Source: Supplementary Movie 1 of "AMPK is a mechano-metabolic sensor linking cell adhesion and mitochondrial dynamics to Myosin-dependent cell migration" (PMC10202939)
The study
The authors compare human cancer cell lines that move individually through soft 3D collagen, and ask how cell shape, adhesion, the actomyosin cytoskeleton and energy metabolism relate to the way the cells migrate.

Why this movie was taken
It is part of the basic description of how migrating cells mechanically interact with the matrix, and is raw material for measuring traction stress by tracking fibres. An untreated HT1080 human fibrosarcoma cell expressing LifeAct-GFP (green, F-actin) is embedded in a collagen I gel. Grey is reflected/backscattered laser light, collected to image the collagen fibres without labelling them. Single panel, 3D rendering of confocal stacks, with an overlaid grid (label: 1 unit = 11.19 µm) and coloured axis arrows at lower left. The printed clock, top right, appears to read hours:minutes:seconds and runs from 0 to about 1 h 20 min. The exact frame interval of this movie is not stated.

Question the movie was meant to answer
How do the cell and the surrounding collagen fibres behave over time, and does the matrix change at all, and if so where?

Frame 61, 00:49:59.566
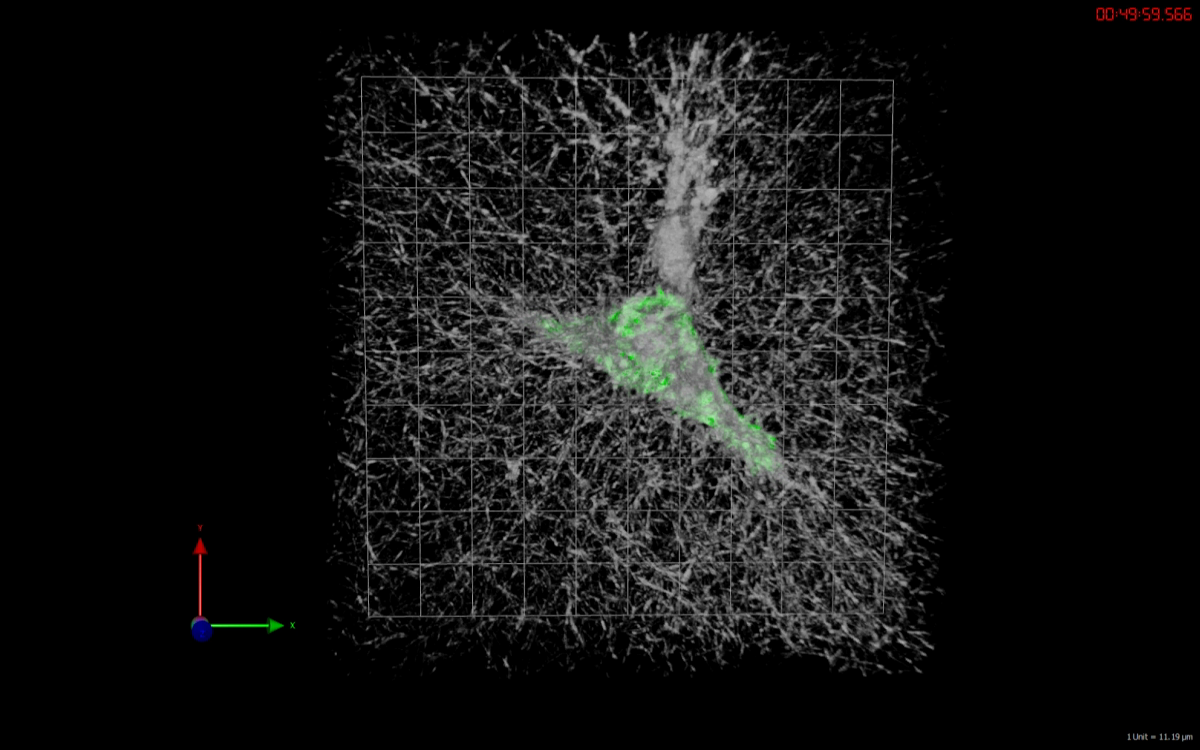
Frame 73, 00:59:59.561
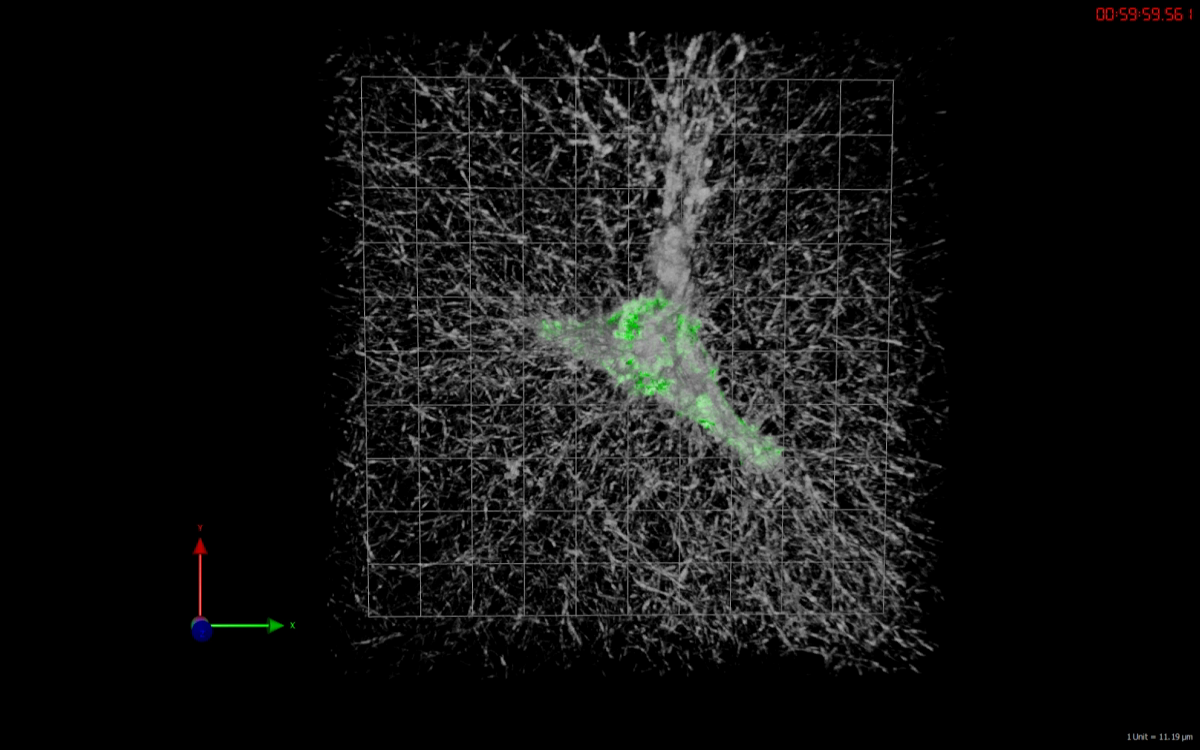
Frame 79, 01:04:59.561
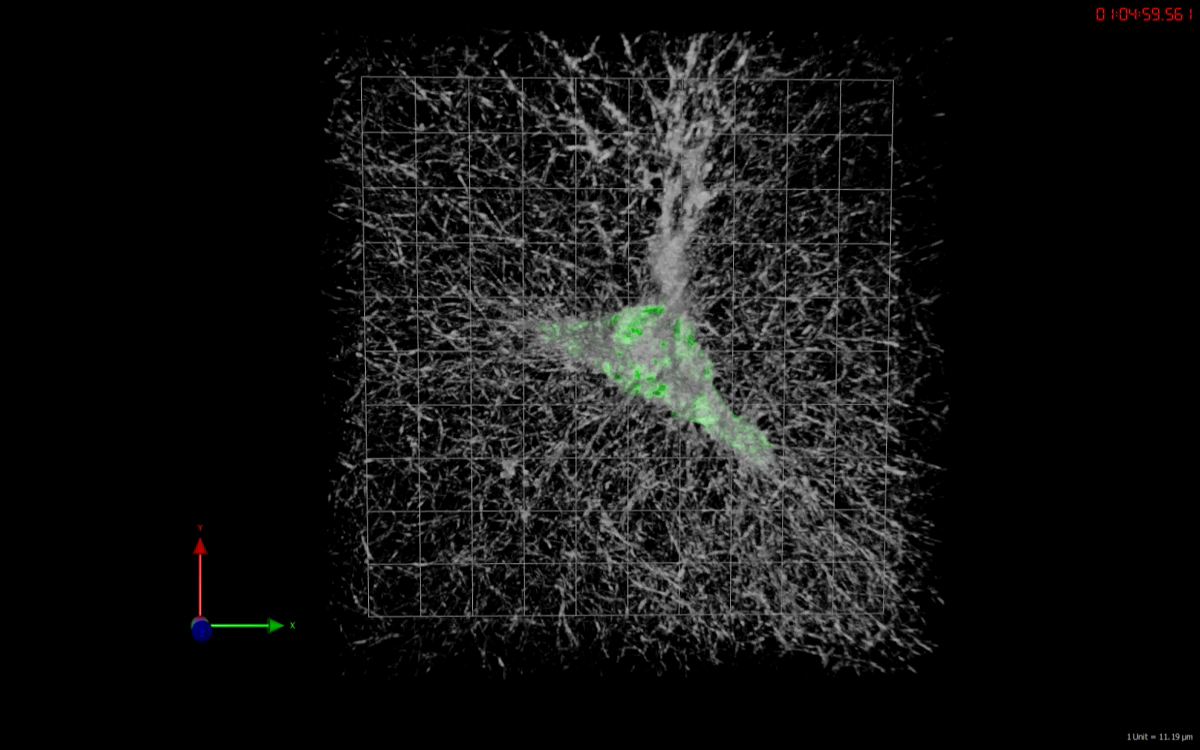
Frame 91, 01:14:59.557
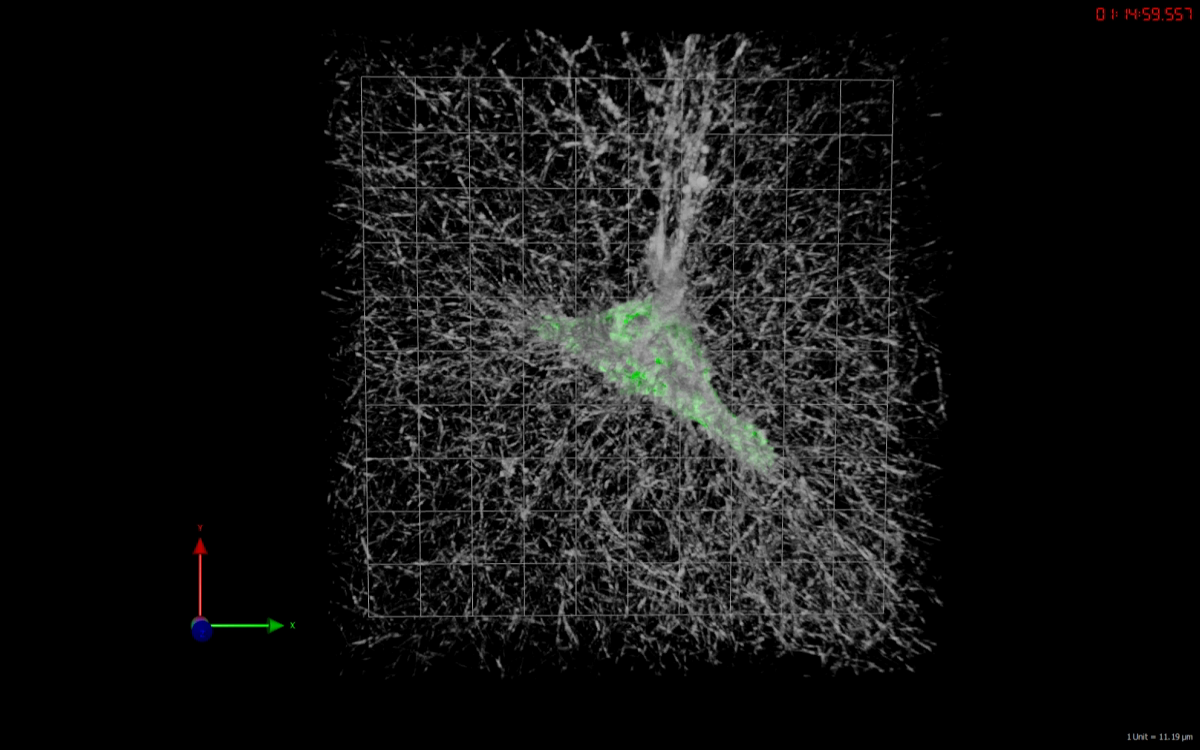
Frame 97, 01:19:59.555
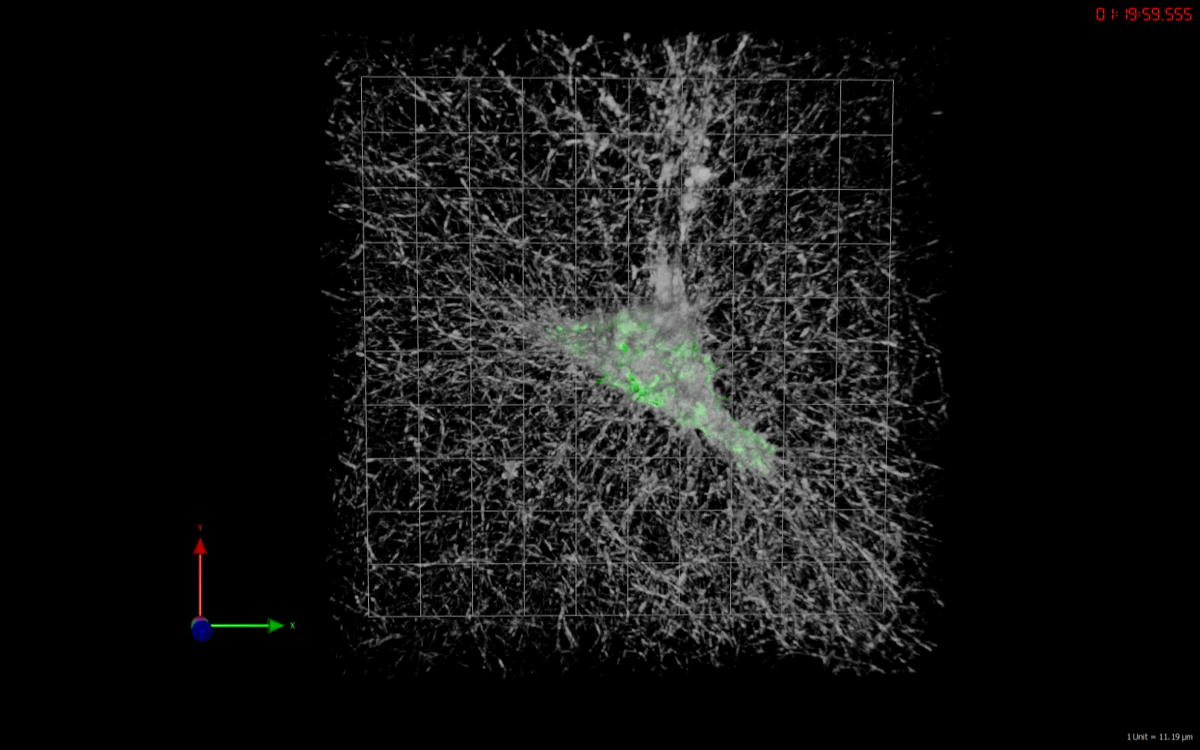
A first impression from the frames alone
The tethering band fails inside itself, leaving a stub on the cell while the outer band recoils. Seen: between about 70 and 80 min the outer band and its clump move outward by a total of about 4 µm. The near end stays on the cell as a blunt stub, with only ragged strands between, and the surrounding gel does not share the motion. Established: stretched fibre matrices can recoil when an adhesion fails. Inference: the weakest element was not at the visible cell edge. It was a fibre-fibre contact, a weakened fibre stretch or a thin cell process inside the band. The recoil roughly undoes the inward displacement gathered during filming, so much of the load was stored elastically, while the stub may be a lasting local change. This bears directly on whether and where the matrix changes, and on using fibre displacement as a stress readout.

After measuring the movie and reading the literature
A cell's collagen tether lets go and recoils
In one filmed cancer cell, a collagen strand held taut by the cell springs back about 4 µm in ten minutes while a short stump stays on the cell; whether the cell's own tail or the collagen gave way cannot be seen, though the tail is the likelier.

One HT1080 cell in soft collagen holds a dense band at its third corner. Late in the film the outer part of that band springs away from the cell. This is one event in one cell, seen in three images five minutes apart.

What cannot be tested comes first. Nothing marks membrane, adhesions or collagen separately, so the point that failed, and why, is not visible. What is secure is the recoil: every usable outer patch moves outward in both steps, 53 of 53 by a median 2.5 µm and 69 of 69 by 1.7 µm, about 4 µm in all. The same kind of tracker recovers known shifts, the bright clump gives the same distance by eye-independent position, and motion has nearly stopped one image later in Movie 3. A stub stays by the cell and reflectance drops between the two.

Rechecking weakened one earlier claim. I had said that the near end measurably moves inward. Most of its patches cannot be matched: 17 of 49 and then 6 of 49 are usable. These point inward or nowhere, with one exception, and the authors' own arrows point inward, but the size is unknown. I claim only that the stub does not follow the recoil. Two parts of the first reading also fail: neighbouring gel is partly dragged along, and recoil exceeds the inward motion gathered during filming.

The first reader's broad inference included a thin cell process inside the band. I favour that, or its adhesions, at about 55%. A LifeAct spot lies some 20 µm out in the band in 8 of 17 images, and bright reflection alone does not explain it. The stub takes on the cell's depth and ends as a cone on the cell. Against this, the spot is lost half an hour or more before release and fades faster than the cell, green in the band core is thresholded away, and the bright inner part does not shorten steadily. Collagen failure, or a steep link dark in reflection, remains possible.

The paper plots this motion in Movie 2, and I found no comment on it in the passages read. Its calculation assumes an unbroken elastic gel. Stretch, rear release and recoil with actin remnants are known, in collagen too, as is fibre relaxation after rear detachment in cancer cells. What is left is one example with the split beyond the visible cell edge.

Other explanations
A. Collagen-to-collagen failure within the band, leaving a compacted collagen stub: about 25%. For: the gap lies beyond the green edge; strands look drawn out at 75 min. Against: stub takes the cell's depth and shape. Not excluded, since collagen is unlabelled.
B. No true break: tension fell or the process lengthened, and a steep link is dark in reflection: about 13%. For: the join spans two depths; Methods note vertical fibrils give no backscatter; some strands still cross. Against: authors' inward stub arrows and recoil with almost no early gradient along the outer band.
C. Proteolysis as sole cause: about 5%; a gradually thinning waist fits, nothing tests it.
D. Drift, stage shift or video fault: under 2%. The gel patches stay within 0.2 µm or so, outer patches are unanimous, and two other renderings agree.

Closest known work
Nearest: PMC6414652 (passages opened). Cells stretch fibres, the trailing edge fails, the matrix recoils and actin/paxillin puncta remain on the matrix; synthetic fibres, and NIH3T3 in collagen; HT1080 in its cell-type tests. Same: stretch, release, recoil, LifeAct material out on the matrix. Differs: no sudden body jump seen here, and the spot precedes release rather than appearing with it. Left as new: one HT1080 example in which the split lies beyond the visible cell edge, within a dense band.
PMC9098560 (passages opened): LifeAct bladder cancer cells in collagen; fibres relax away after rear detachment. Same process; no stub in the passages read.
PMC5635002 (passages opened): traction-made collagen bundles partly persist after unloading.
PMC4643399 (passages opened): retracting adhesions tug and uncouple from collagen.
PMC6863396, PMC7984637, PMC4909212: abstract openings only.

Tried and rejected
Near-end displacement from mixed patches: withdrawn after checks showed ambiguous matches and limit hits. The point-by-point split position along the band is withdrawn for the same reason. Mean green in the band as a test for cell: uninformative, thresholded to zero. Furthest bright row as process length: no steady shortening, counts against the retracting-tail reading. Movie 3 bead and 'left2' tracks: mis-tracked, match 0.55-0.57. Brightest-blob position before frame 25 picked the band rather than the clump. Untextured patches failed. First script failed on import.

